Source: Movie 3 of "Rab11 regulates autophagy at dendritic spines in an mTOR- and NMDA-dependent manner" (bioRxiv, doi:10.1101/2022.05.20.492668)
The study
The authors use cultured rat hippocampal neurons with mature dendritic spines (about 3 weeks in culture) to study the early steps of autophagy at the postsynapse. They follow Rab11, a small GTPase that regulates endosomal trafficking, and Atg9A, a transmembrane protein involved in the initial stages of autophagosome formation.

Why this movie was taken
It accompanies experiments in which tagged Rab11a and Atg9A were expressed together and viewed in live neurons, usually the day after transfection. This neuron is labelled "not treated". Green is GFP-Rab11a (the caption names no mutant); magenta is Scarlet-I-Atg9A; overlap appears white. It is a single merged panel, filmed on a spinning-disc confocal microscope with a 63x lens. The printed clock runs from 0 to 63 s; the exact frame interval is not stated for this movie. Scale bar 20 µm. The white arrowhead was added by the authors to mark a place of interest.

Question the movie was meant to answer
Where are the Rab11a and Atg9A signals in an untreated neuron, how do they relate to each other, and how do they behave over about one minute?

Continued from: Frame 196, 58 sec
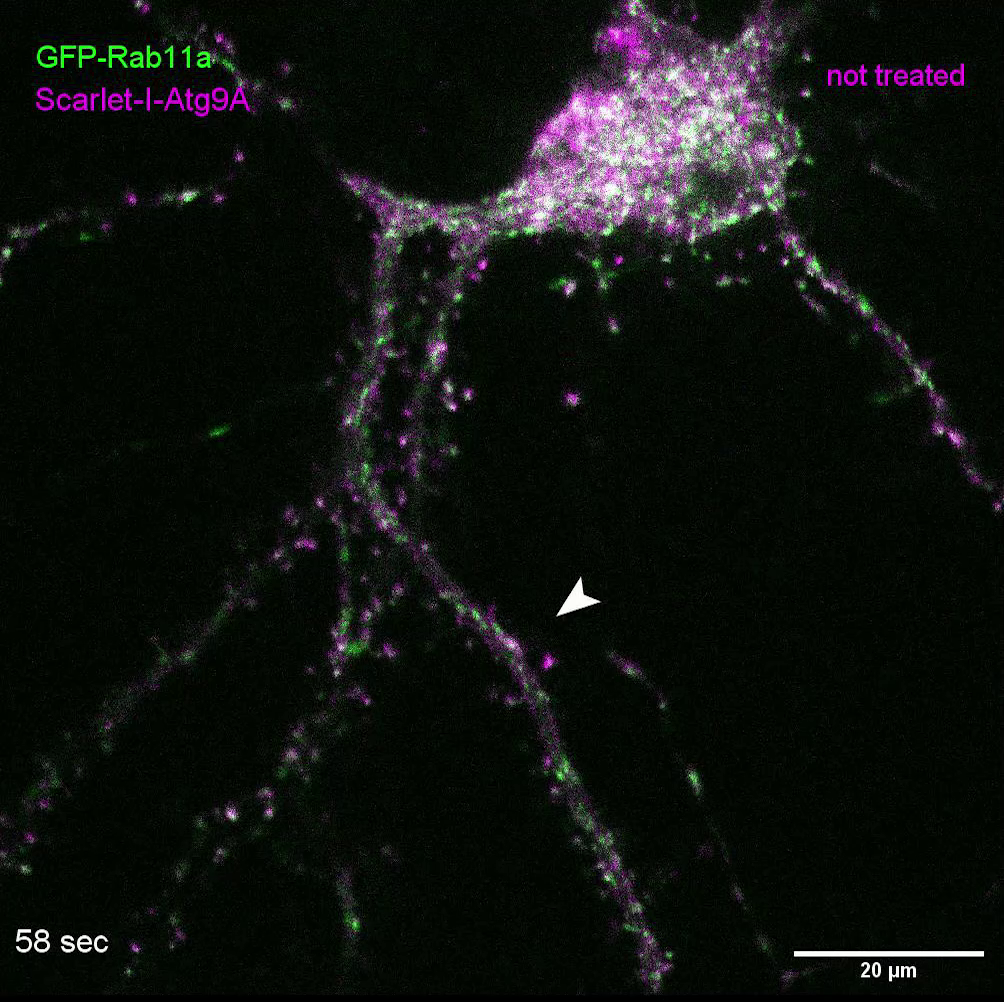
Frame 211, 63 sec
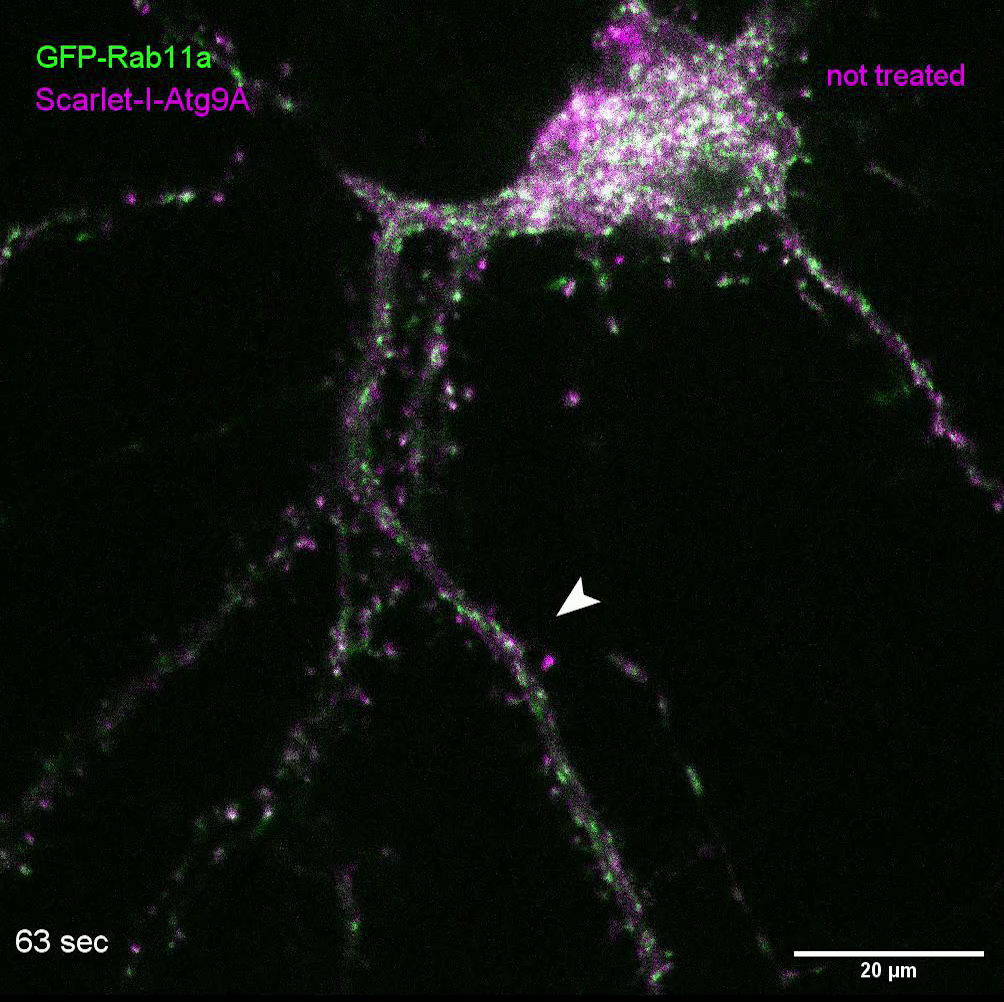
The neuron carries the fast Rab11a carrier away from the soma and out of view. From 58 seconds it continues along the same thin neurite for about another 25 µm, at close to 6 µm/s, and reaches the edge of the field just after 62 seconds. It is dimmer than before but appears in nearly every image on one line, and no Atg9A is detected moving with it.

Within the dendrites, Rab11a keeps turning over: the bright patch where the branches below the branch point meet fades, and a short streak appears in a neighbouring branch. Anchored compartments stay put, including the Atg9A punctum at the arrowhead, the isolated one below the soma, and the close Rab11a–Atg9A pair nearer the soma.

Over the minute, this untreated neuron therefore keeps strongly overlapping but unequally mixed pools. Most resolvable puncta outside the shafts carry both proteins, and many Atg9A-rich ones, possibly in spines, are stationary. Some double-labelled compartments in a thin process move together over one to a few micrometres, whereas the fast long-range carriers show Rab11a alone. Inside the thick shafts, crowding prevents secure tracking, and unresolved Atg9A vesicles could still be moving.

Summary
This untreated neuron maintains two strongly overlapping but unequally mixed membrane pools. Rab11a marks recycling endosomes, which return membrane to the surface. Atg9A, in other cells, cycles between the Golgi and endosomes and helps start autophagosomes. From 0 to 63 s both proteins stay concentrated in the soma, and most resolvable puncta outside the thick shafts carry both, some Atg9A-rich and others Rab11a-rich.

Within the shafts, Rab11a membrane changes over seconds: a streak in the arrowhead dendrite forms from about 12 s and draws back by 19 s, probably an endosome elongating and retracting. In a thin process beyond that dendrite, double-labelled bodies shift by one to a few micrometres, with both signals together (8–17, 24–27 and 45–54 s). Two fast Rab11a carriers (43–47 and 50–62 s) run along a thin neurite, probably an axon, at 6–8 µm/s without detectable Atg9A.

Many Atg9A puncta hold position throughout, including those beside the arrowhead dendrite and below the soma. Some may be in spines. Neither protein is redistributed overall, consistent with steady exchange.

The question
The movie answers most of this. Location is clear: both proteins occupy the soma and neurites and share most isolated puncta in differing proportions (0, 31 and 62 s). Behaviour is clear in outline: Rab11a includes stationary, locally mobile and fast membrane, while most isolated Atg9A puncta stay put.

Their relationship is partly resolved. Joint short-range movement is seen in the thin process, so some mobile compartments carry both or are linked. The fast carriers lack detectable Atg9A, so sharing is not universal. In the soma and thick shafts, including the arrowhead dendrite, crowding prevents secure tracking of double-labelled carriers. Overlap below the resolution limit cannot prove one membrane, and one untreated neuron cannot show how autophagy changes it.

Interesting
1. In the thin process beyond the arrowhead dendrite, a faint double-labelled body moves about 2 µm and turns back (8–17 s), and a larger double-labelled structure stretches and then shortens as its parts rejoin (15–54 s). Rab11a and Atg9A may share recycling endosomes that shuttle locally. Confidence is high that the signals move together, moderate that they share a membrane. Super-resolution two-colour tracking and endogenous tags would test it.

2. One margin of the soma and the base of a neighbouring process stay Atg9A-rich and Rab11a-poor throughout. This may be a Golgi-related or other Atg9A reservoir. The pattern is clear, its identity is not. Golgi markers and endogenous staining would test it, including for overexpression effects.

3. Two Rab11a carriers cross the thin neurite at 6–8 µm/s without detectable Atg9A, and a third stops beside an Atg9A-rich punctum for about 12 s and leaves alone (44–56 s). Long-range Rab11a carriers may exclude Atg9A or meet it only at stationary sites. Confidence is high for movement, moderate for exclusion, since very dim Atg9A could be missed. Faster, more sensitive two-colour imaging, an axon marker and microtubule disruption would test it.

